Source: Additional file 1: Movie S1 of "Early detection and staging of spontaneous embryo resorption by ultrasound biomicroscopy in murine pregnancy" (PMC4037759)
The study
The authors follow pregnancies in live wild-type C57BL/6 mice with ultra-high frequency ultrasound (ultrasound biomicroscopy), usually scanning daily, and compare conceptuses undergoing spontaneous resorption with their normal littermates and with histology.

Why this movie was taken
It is the reference for normal development on days 6 to 8 of pregnancy; the first day on which implantation sites are seen by ultrasound is counted as day 5. Scans are made through the shaved abdomen of isoflurane-anaesthetised females, with a 30-70 MHz transducer set to 50 MHz. There is no stain or reporter: grey level shows echo strength, so strongly reflecting tissue is bright and clear fluid is dark. The movie opens with a title card; a banner gives the day, and coloured words and arrows (for example "Embryo", "Amniotic cavity") were added by the authors. The numbered scale at the right edge is probably depth in mm (unit not printed in the frames seen). It is not a continuous time lapse: live scans from different days are joined, and the frame interval is not stated.

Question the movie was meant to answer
What does a normal implantation site look like by ultrasound on each of these days, and which parts of the conceptus and uterus can be made out?

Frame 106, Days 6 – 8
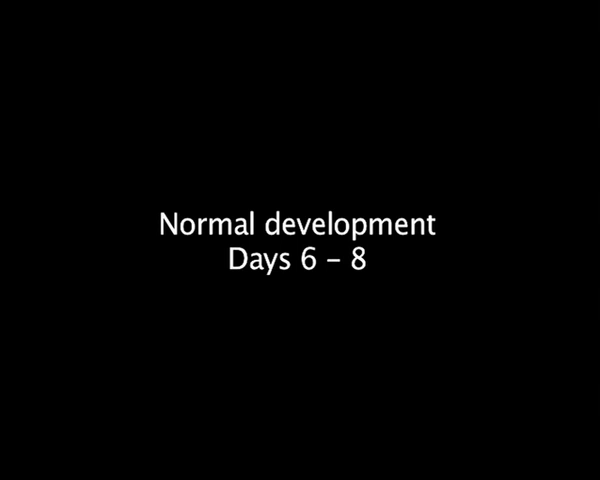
The system is the early implantation site in a live pregnant mouse, where a conceptus and the uterine wall build a shared structure. In mice generally, the blastocyst attaches on the antimesometrial side of the uterus, and the surrounding stromal cells, primed by progesterone, enlarge and divide into decidua. This tissue feeds and encloses the embryo before a placenta exists, and limits trophoblast invasion. Within it the epiblast and extraembryonic tissues form an egg cylinder, while the ectoplacental cone grows toward the mesometrial side, where maternal vessels enter. Over roughly the days covered here, gastrulation lays down mesoderm, and fluid-filled amniotic and exocoelomic cavities open and separate the embryo from its membranes.

Ultrasound should follow this through echo differences: decidua, embryo and muscle scatter sound to different degrees, whereas clear cavity fluid returns little. The scans ask which of these parts can be recognised each day in healthy sites, giving a baseline against which resorbing littermates can be judged. Growth must be inferred by comparing days, since the clips are not continuous.

No tissue is visible yet: the frame is only the title "Normal development, Days 6 – 8", so the state of any embryo or decidua cannot be read from it.

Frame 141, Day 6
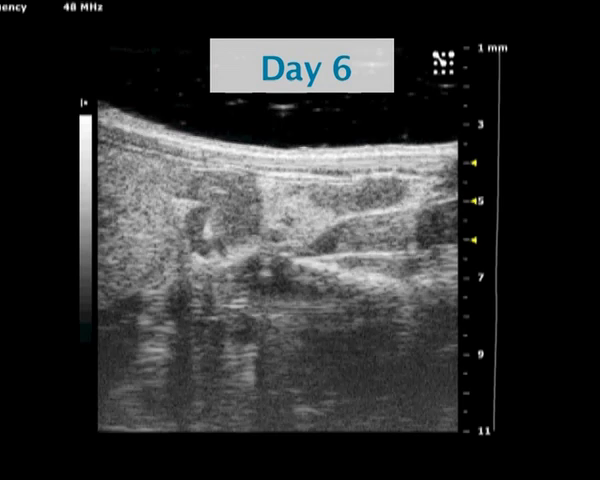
The pregnant female is now in view at day 6, when the uterus should consist of short swellings along each horn, most of their bulk being decidua rather than embryo. The mother's abdominal wall forms the layered, strongly reflecting band, and soft organs lie directly beneath it. One rounded, weakly echoing body about 2 mm across, with a small bright core beside a darker crescent, has a plausible size for an implantation site: the core could be the closed lumen or the conceptus, and the surrounding tissue decidua and muscle. A bowel loop in cross-section could look similar, and the authors have not labelled it yet. The brighter, grainy tissue around it is probably fat, and the elongated, line-bounded bodies nearby may be uterine horn or gut.

No clear fluid-filled cavity is recognisable, as expected if the egg cylinder is still only a few hundred micrometres long. Echoes fade in deeper tissue because high-frequency sound is absorbed, so darkness there does not mean fluid. The scale does print mm.

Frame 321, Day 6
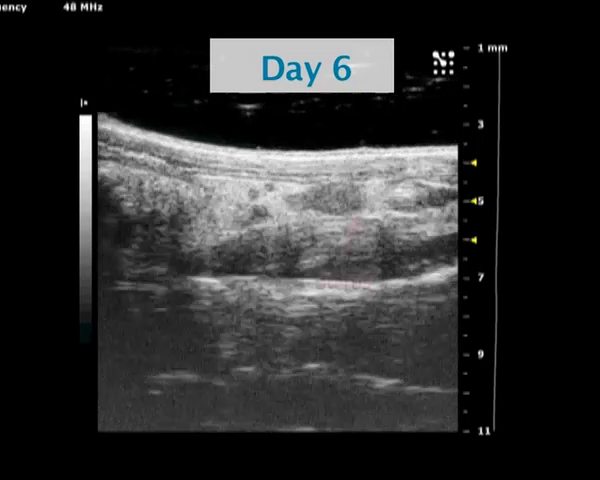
The authors now mark the uterus, and the arrow tip ends at the lower edge of a small, weakly echoing oval just under the abdominal wall, about 2 mm long and under 1 mm thick. This oval stays in place while neighbouring organs change outline, so it is probably a horn cut obliquely. It shows no clear chamber or distinct embryo, which fits an early conceptus enclosed by decidua, though this section could also lie between sites.

The darker, elongated organ beneath has a bright far wall and brighter tissue behind it, suggesting fluid, perhaps bladder or bowel; the arrow tip also touches its upper border, so the label is not fully decisive. My earlier candidate site looks less likely: it is unlabelled and changes into a small dark circle and a folded strand, more like gut. The same sequence replays before the scan changes, so these shifts reflect scan plane or body movement, not growth.

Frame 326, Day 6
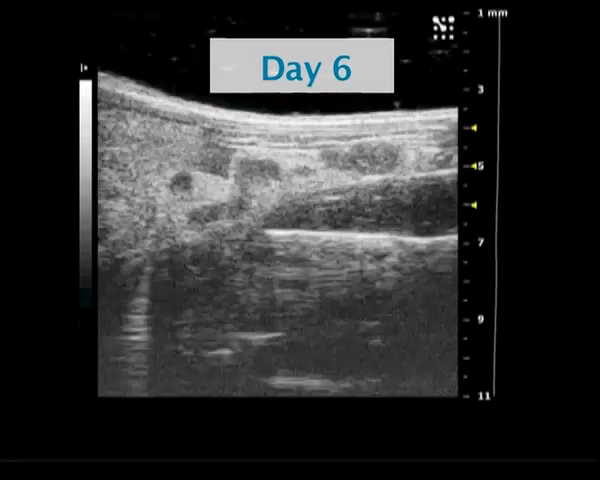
The uterus, if the oval under the abdominal wall is the horn marked earlier, shows some internal structure in this section: a rounded, weakly echoing part about 1.4 mm long and under 1 mm thick, with fine bright echoes near its middle. These could come from the closed lumen and its epithelial lining, with stroma and muscle around them. They are too small and irregular to call an embryo. A decidual swelling at this stage is usually nearer 2 mm across, so this section may pass between sites or through the edge of one.

The tapered organ beneath, with its smooth, bright far wall, resembles a partly filled bladder, although its grainy interior could be artefactual haze or bowel contents. Several small, weakly echoing profiles lie in brighter tissue, probably fat; they could be turns of horn, gut or vessels. The section matches one already seen in the labelled sweep, with the picture only moved on the screen. The inner echoes are therefore a feature of this plane, not something the uterus has newly formed.

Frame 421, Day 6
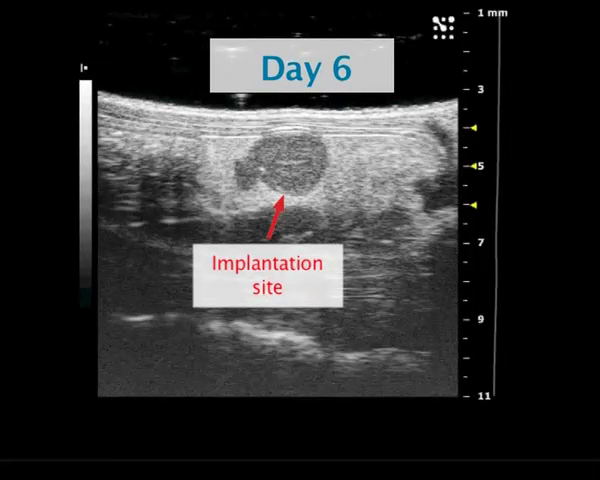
The uterus is now cut through a labelled implantation site, where the decidual response has turned a slender horn into a rounded swelling about 2 mm wide and 1.6 mm deep. As the scan plane moves, the smaller oval under the abdominal wall gives way to this swelling in nearly the same place. This supports the oval being horn, probably beside a site or at its edge, so the size difference reflects position along the uterus, not growth.

The swelling is fairly uniform and weakly echoing, consistent with densely packed decidual cells making up most of its bulk, and it stands out against brighter tissue that is probably fat. Short bright echoes near its centre appear only in the later planes; they may mark the closed lumen or the conceptus-decidua boundary, but no embryo or fluid cavity can be identified. The smaller lobe joined to one side could be adjoining, less swollen horn or the mesometrial attachment.

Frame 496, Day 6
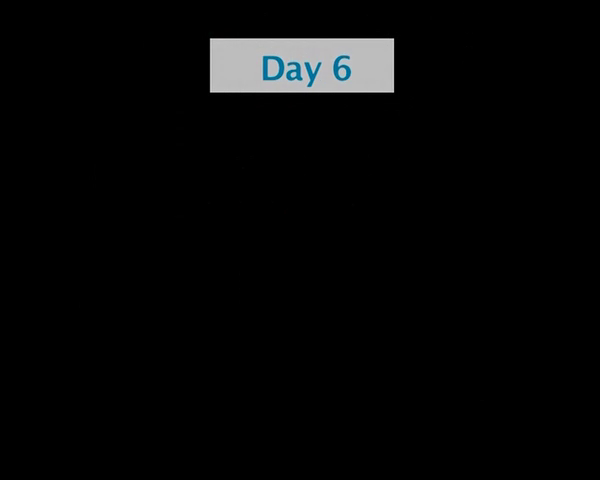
The implantation site does not visibly change. The scan is held on one image, without even breathing movement, and then goes blank, so the interval carries no information about growth, blood flow or uterine contraction.

The held section does sharpen the day 6 baseline: the swelling is solid, with decidua probably making up most of it and no dark fluid space inside. Its central echoes form short, nearly parallel lines, together about 0.7 mm long and lying across the sound beam. A flat tissue boundary at that angle reflects strongly, so apposed surfaces of a closed lumen are a plausible source; the edge of the implantation chamber around the conceptus is another. Their persistence here is not independent support, because the same image is simply being held. The conceptus itself remains unidentified, and the blank screen is a break in the movie, not loss of the site.

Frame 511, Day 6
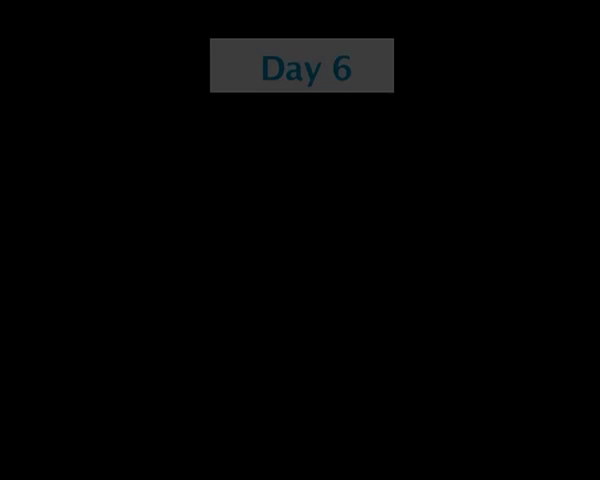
The implantation site is not in view, so nothing can be read about decidua, conceptus or maternal blood flow here; only the day 6 banner remains on a blank screen, and it fades out. This is an editing break that closes the day 6 section.

The day 6 baseline therefore stands as a solid decidual swelling about 2 mm wide, with short central echoes of uncertain origin and no recognisable embryo or fluid cavity. If the next scan is from a later day, the gap would hide many hours of development. In mice generally, this is when decidua keeps expanding, the egg cylinder elongates and gastrulation begins, with the amniotic and exocoelomic cavities opening afterwards. A dark space inside the swelling would be the most telling difference to look for, but a later scan need not show this same site or even the same female.

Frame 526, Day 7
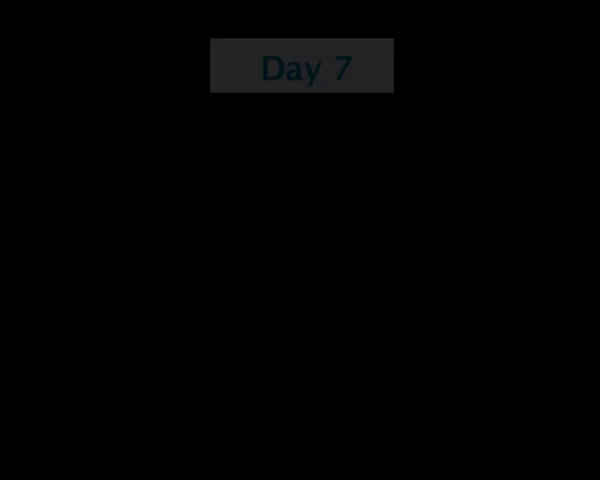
The pregnancy has moved to day 7 by the banner alone; no uterus or conceptus is in view, so roughly a day of development is hidden and nothing can be said yet about how the site changed.

The stage is itself approximate, because the study counts days from when sites first become detectable by ultrasound, and littermates commonly differ by several hours. In mice generally, around this stage the decidua expands quickly as its stromal cells divide and become polyploid, while new maternal vessels grow through it around the conceptus. The egg cylinder elongates and approaches or begins gastrulation, but its early cavity is narrow. The day 7 scan may therefore show a larger swelling before it shows a clear fluid space, and a missing dark cavity would not by itself mean that the embryo is failing.

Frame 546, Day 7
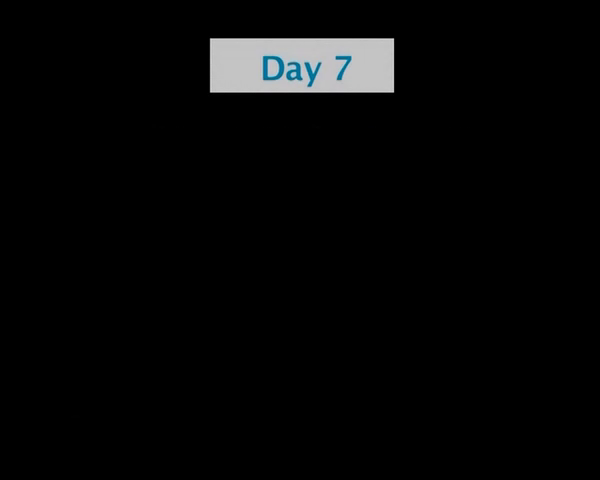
The day 7 implantation site is still out of view: only the banner brightens over a blank screen, so the interval shows nothing about decidua, conceptus or maternal blood flow. The darkness here is the absence of a scan, not fluid in a cavity or loss of the pregnancy.

The day 6 site, solid and about 2 mm wide, therefore remains the only measured reference. When tissue appears, a wider swelling would fit continued decidual growth, but it could also reflect a section nearer the middle of a site, or a different site or female. A change inside the swelling would be more informative, such as an elongated structure distinct from the surrounding decidua, because it could be the conceptus itself.

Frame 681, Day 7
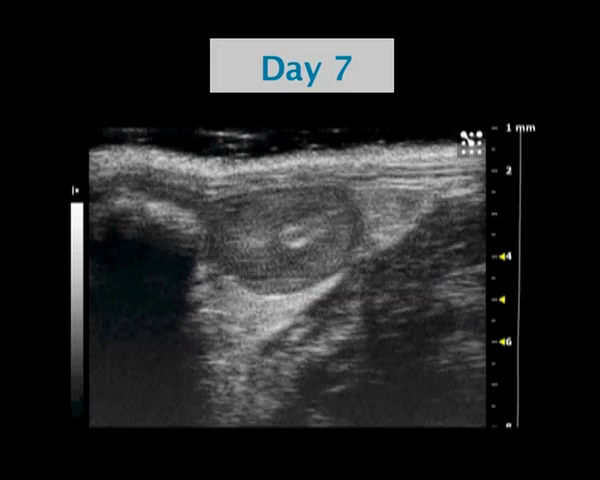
The day 7 implantation site is now a larger decidual swelling with a distinct core, probably the conceptus in its chamber. It measures about 3 mm across and 2 mm deep where first cut, and nearly 4 by 2.5 mm in later sections, against about 2 by 1.6 mm at day 6. That fits stromal cells multiplying and enlarging, although section angle and a different site or female could contribute.

As the scan plane crosses the site, decidua without a core gives way to a thin central echo, then a spindle-shaped core, and finally an oval under 1 mm long with a bright rim and darker slit. The slit could be an early cavity within the egg cylinder, or merely a gap between reflecting chamber surfaces. A fainter patch beside the core might be ectoplacental cone or mesometrial decidua. The darker outer rim is probably uterine muscle.

The neighbouring curved reflector casts an acoustic shadow, suggesting bowel containing gas or faeces, so the blackness beneath it is not embryonic fluid.

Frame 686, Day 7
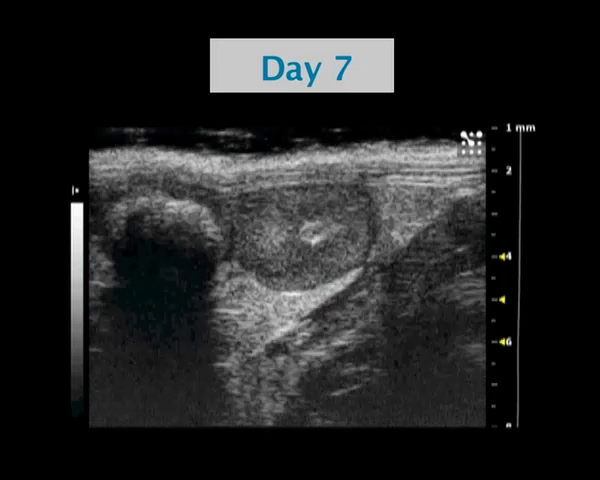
The conceptus, or the chamber holding it, now looks more like a small enclosed structure than a pair of apposed surfaces. The core is cut as a nearly closed, uneven bright ring about 0.6 mm across around a darker centre, whereas the previous section showed an oval with a slit. This modestly favours a narrow space within or around the egg cylinder, though the chamber rim could give the same pattern and the authors have not labelled it.

The ring still lies off-centre, with the fainter echogenic patch toward the bowel side. Its persistence suggests a real tissue difference, with ectoplacental cone or mesometrial decidua still plausible; in mice the embryo normally lies toward the antimesometrial side. A thin dark rim, probably myometrium, now outlines both ends of the swelling, which measures about 3.4 by 2.5 mm.

The shorter core and the bowel's fuller arch come with a shifted scan plane, so they show no embryonic shrinkage or uterine contraction.

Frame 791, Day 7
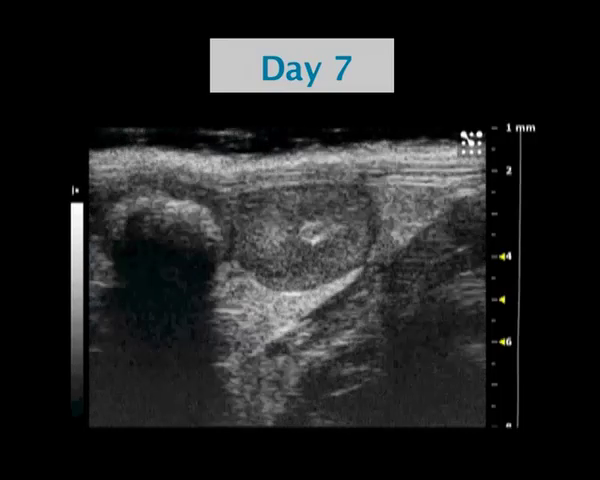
The implantation site itself does not develop here: the scan crosses it again and returns to almost exactly the same section, probably a replay of the same sweep, so the core's changing form is its three-dimensional shape rather than growth or contraction.

The core begins as a thin bright line about 0.7 mm long, widens into a spindle about 1 mm long, then becomes a ring about 0.6 mm across with a dark centre, and briefly narrows to a compact bright spot before the ring returns. A line could be where decidual walls meet across a closed lumen or chamber; the ring could be where they part around the conceptus, or the egg cylinder's own wall around a narrow cavity.

The fainter patch is absent beside the line and clearest beside the ring and spot. It therefore occupies only part of the site, as ectoplacental cone or mesometrial decidua would, but a repeated sweep cannot decide between them.

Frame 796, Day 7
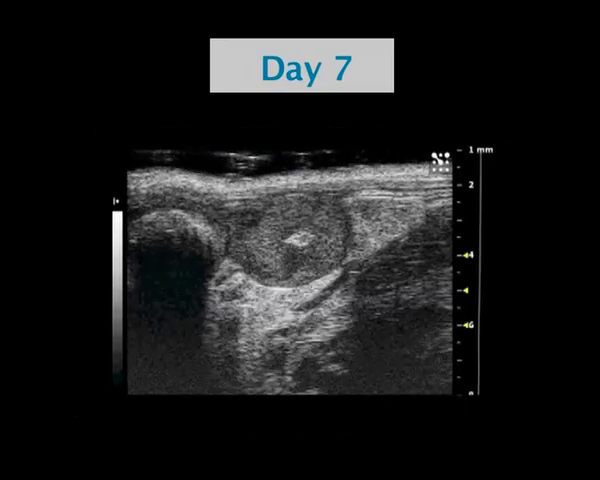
The implantation site keeps its size, about 3.4 mm across and 2.6 mm deep against the depth scale, so the smaller picture is a change of display rather than uterine shrinkage.

The conceptus, or its chamber, is now cut as a bright lozenge about 0.8 by 0.45 mm, with only a faint darker interior. The ring's dark centre therefore occupies only some planes, as a narrow, closed space would, and there is still no open amniotic cavity. A dark patch lies directly beneath the lozenge. Because it is on the far side of a strong reflector, it could be acoustic shadow, although looser decidua or blood-filled maternal sinuses could look similar; it is not safely fluid.

The fainter echogenic patch now looks like a broad zone of grainy tissue reaching around the core, inside a darker periphery. That extent favours regional differences in the decidua over an ectoplacental cone, which is usually only a few hundred micrometres across at this stage.

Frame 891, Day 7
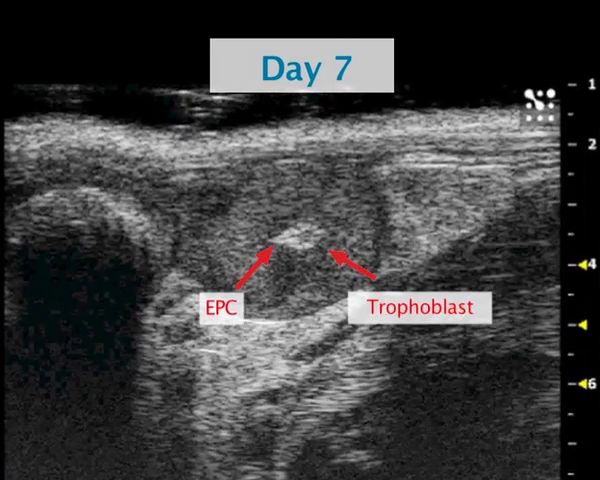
The conceptus can now be assigned to the bright core, because the authors place the ectoplacental cone (EPC) at its bowel-side end and trophoblast at its opposite, deeper edge. This weakens my reading of the core as an empty lumen. It also corrects my earlier suggestion that the fainter patch might be the cone: that broad tissue is more likely decidua.

In mice generally, the cone grows from polar trophectoderm toward the mesometrial side, so the bowel side is probably mesometrial here. The cone supplies trophoblast for the placenta, while giant cells around the conceptus erode decidua and tap maternal blood spaces. In other mouse ultrasound work at E6.5, the cone region was the brightest part of the conceptus because calcium deposits border it (PMC1436015). The same could explain the strong echoes here, although single cells and deposits are not resolved.

The site is simply enlarged: the core still measures about 0.9 by 0.45 mm, so there is no growth. The dark area beneath remains unlabelled and could be shadow or maternal sinuses, and no embryo proper or amniotic cavity is marked.

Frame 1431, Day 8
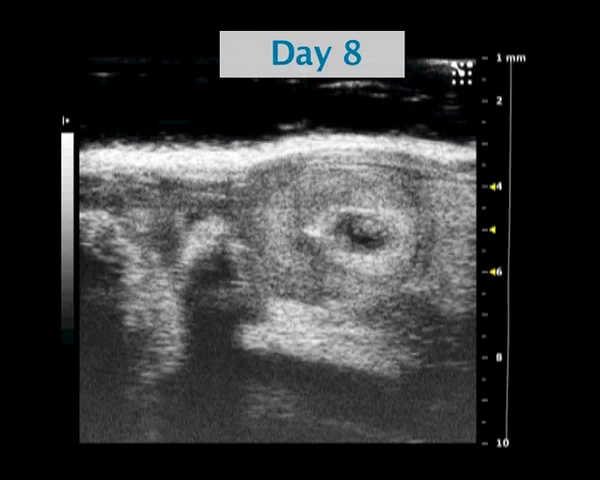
The conceptus acquires a recognisable cavity in a scan bannered day 7.5, and by day 8 it holds clear fluid. At day 7.5 the authors label a proamniotic cavity, embryonic trophoblast and ectoplacental cone (EPC) in a swelling about 4.2 by 2.5 mm. The cavity is a dark slit about 0.7 mm long and 0.15 mm wide between parallel bright walls, at the end away from the cone, and shows only in some planes. In other mouse ultrasound work this cavity was about 0.15 mm across at E6.5 (PMC1436015). The cone faces a cluster of echo-poor round profiles outside the swelling; they could be mesometrial vessels or coiled oviduct.

At day 8 the dark area is about 1.2 by 0.8 mm, enclosed by an echogenic ring, with bright tissue directly behind it, so fluid is much likelier than shadow. In mice generally, small spaces in the new mesoderm fuse into the exocoelom, and the amnion then closes off the amniotic cavity (PMC3163621); either cavity, or both, could lie here. Grainy tissue about half a millimetre across projects into the fluid and is probably the embryo or its membranes, still unlabelled. A compact bright spot on the ring's bowel side is a candidate for the cone.

The day 8 swelling measures roughly 4.3 by 3.6 mm, consistent with continued decidual growth. The surroundings differ from day 7.5, so site, female and section may differ too.

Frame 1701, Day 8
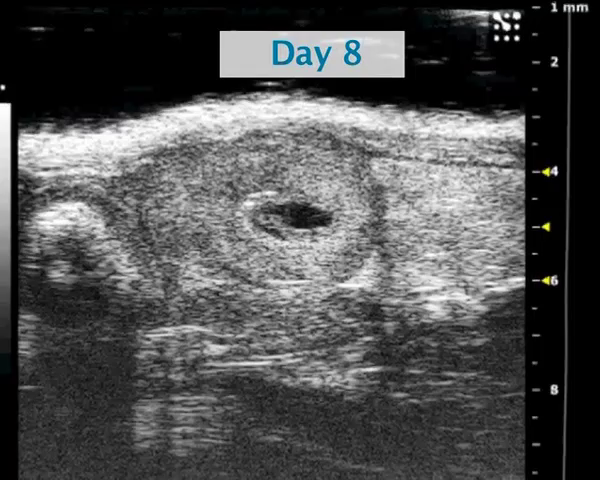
The conceptus now reads as a closed, fluid-filled structure with tissue inside, all embedded in solid decidua. As the scan moves to and fro across the site, the fluid dwindles and widens again, gives way to decidua with only faint central echoes, then returns as a slit and a wider dark space. The same sweep is then shown again. The cavity therefore occupies only the middle of the swelling; its appearance and changing outline are three-dimensional shape, not opening or collapse.

In some planes a rounded, echogenic body about half a millimetre across lies at the end away from the bowel. If the day 7 orientation holds, that is antimesometrial, where a mouse embryo normally lies, so it is the best candidate for the embryo proper. The final plane misses it, showing fluid about 1 by 0.5 mm, with greyer tissue toward the bowel that could be membranes or extraembryonic tissue. Amniotic, exocoelomic and yolk sac cavities remain indistinguishable.

My earlier bright spot now resembles part of a bright cap on the conceptus, still possibly ectoplacental cone. The final enlargement is magnification, not growth.

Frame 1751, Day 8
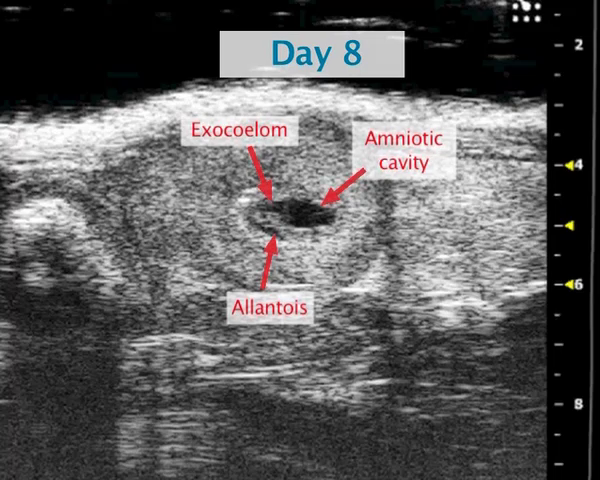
The conceptus has begun building its link to the future placenta: the authors identify an allantois, alongside the exocoelom and amniotic cavity. The grey tissue I left as membranes or extraembryonic tissue is therefore probably allantois, about half a millimetre across and edged below by a thin dark line, as expected for a bud projecting into fluid. In mice generally, it grows from posterior streak mesoderm across the exocoelom to the chorion and later forms the umbilical vessels; contact is not visible here.

The labels also separate the cavities I called indistinguishable: exocoelom lies toward the bowel and amniotic cavity at the opposite end. That order fits the mesometrial–antimesometrial axis inferred on day 7. The dark space still looks almost continuous, probably because the amnion, only two cell layers thick, is not resolved in this section, so the exact boundary is uncertain.

The section is held and enlarged; the fluid remains about 1 by 0.5 mm, so nothing grew. The embryo proper is still unmarked.

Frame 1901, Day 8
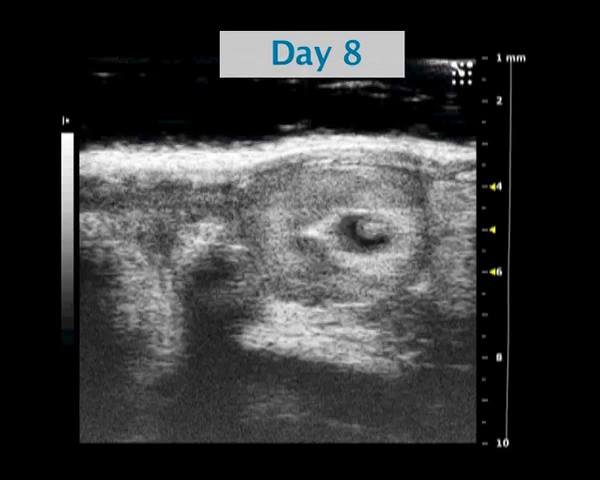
The conceptus shows again that its fluid space contains solid tissue. A rounded, echogenic body, roughly 0.7 by 0.5 mm with a slightly darker centre, lies toward the end away from the bowel, with dark fluid curving around its bowel-side and deep faces. This end held the amniotic cavity in the labelled section, so the body remains the best candidate for the embryo proper. In mice generally, the embryo near this stage is folding, so a rounded cut with a less echogenic middle is plausible. An oblique cut through the allantois would look similar, and no labels are shown here.

The labelled section was held unchanged until the edit. The body's reappearance and the larger cavity, about 1.2 by 0.8 mm, therefore reflect another plane, not growth. The dimensions match the first day 8 section, suggesting a return to that scan.

The bright tissue tapering toward the bowel is again consistent with ectoplacental cone and converging chamber walls.

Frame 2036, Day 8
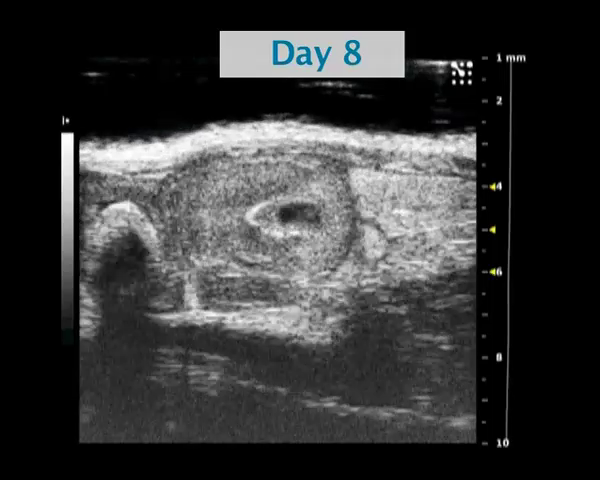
The conceptus shows itself as a closed, fluid-filled capsule that occupies only part of the decidual swelling. As the scan crosses the site, the embryo candidate drops out and the fluid narrows. Both then return, and one section is solid decidua with faint central echoes. The fluid comes back, almost vanishes once more and widens again. This repeats the earlier day 8 sweep, so the cavity is not collapsing or refilling. Because the views on either side of the solid section resemble each other, the scan probably runs off one end of the conceptus and back.

In one section two offset dark lobes have tissue between them. They could be exocoelom and amniotic cavity indented by allantois or amnion, though an oblique cut could do the same.

The last section again has fluid about 1 by 0.5 mm, with a thin, bright curved shell around greyer tissue at its bowel-side end. The shell may be the trophoblast-decidua boundary, with allantois, chorion or cone tissue inside. Seen in a different plane, it does not overturn the reading of the bright taper as ectoplacental cone: in other mouse ultrasound work the cone region is outlined by a bright V (PMC1436015).

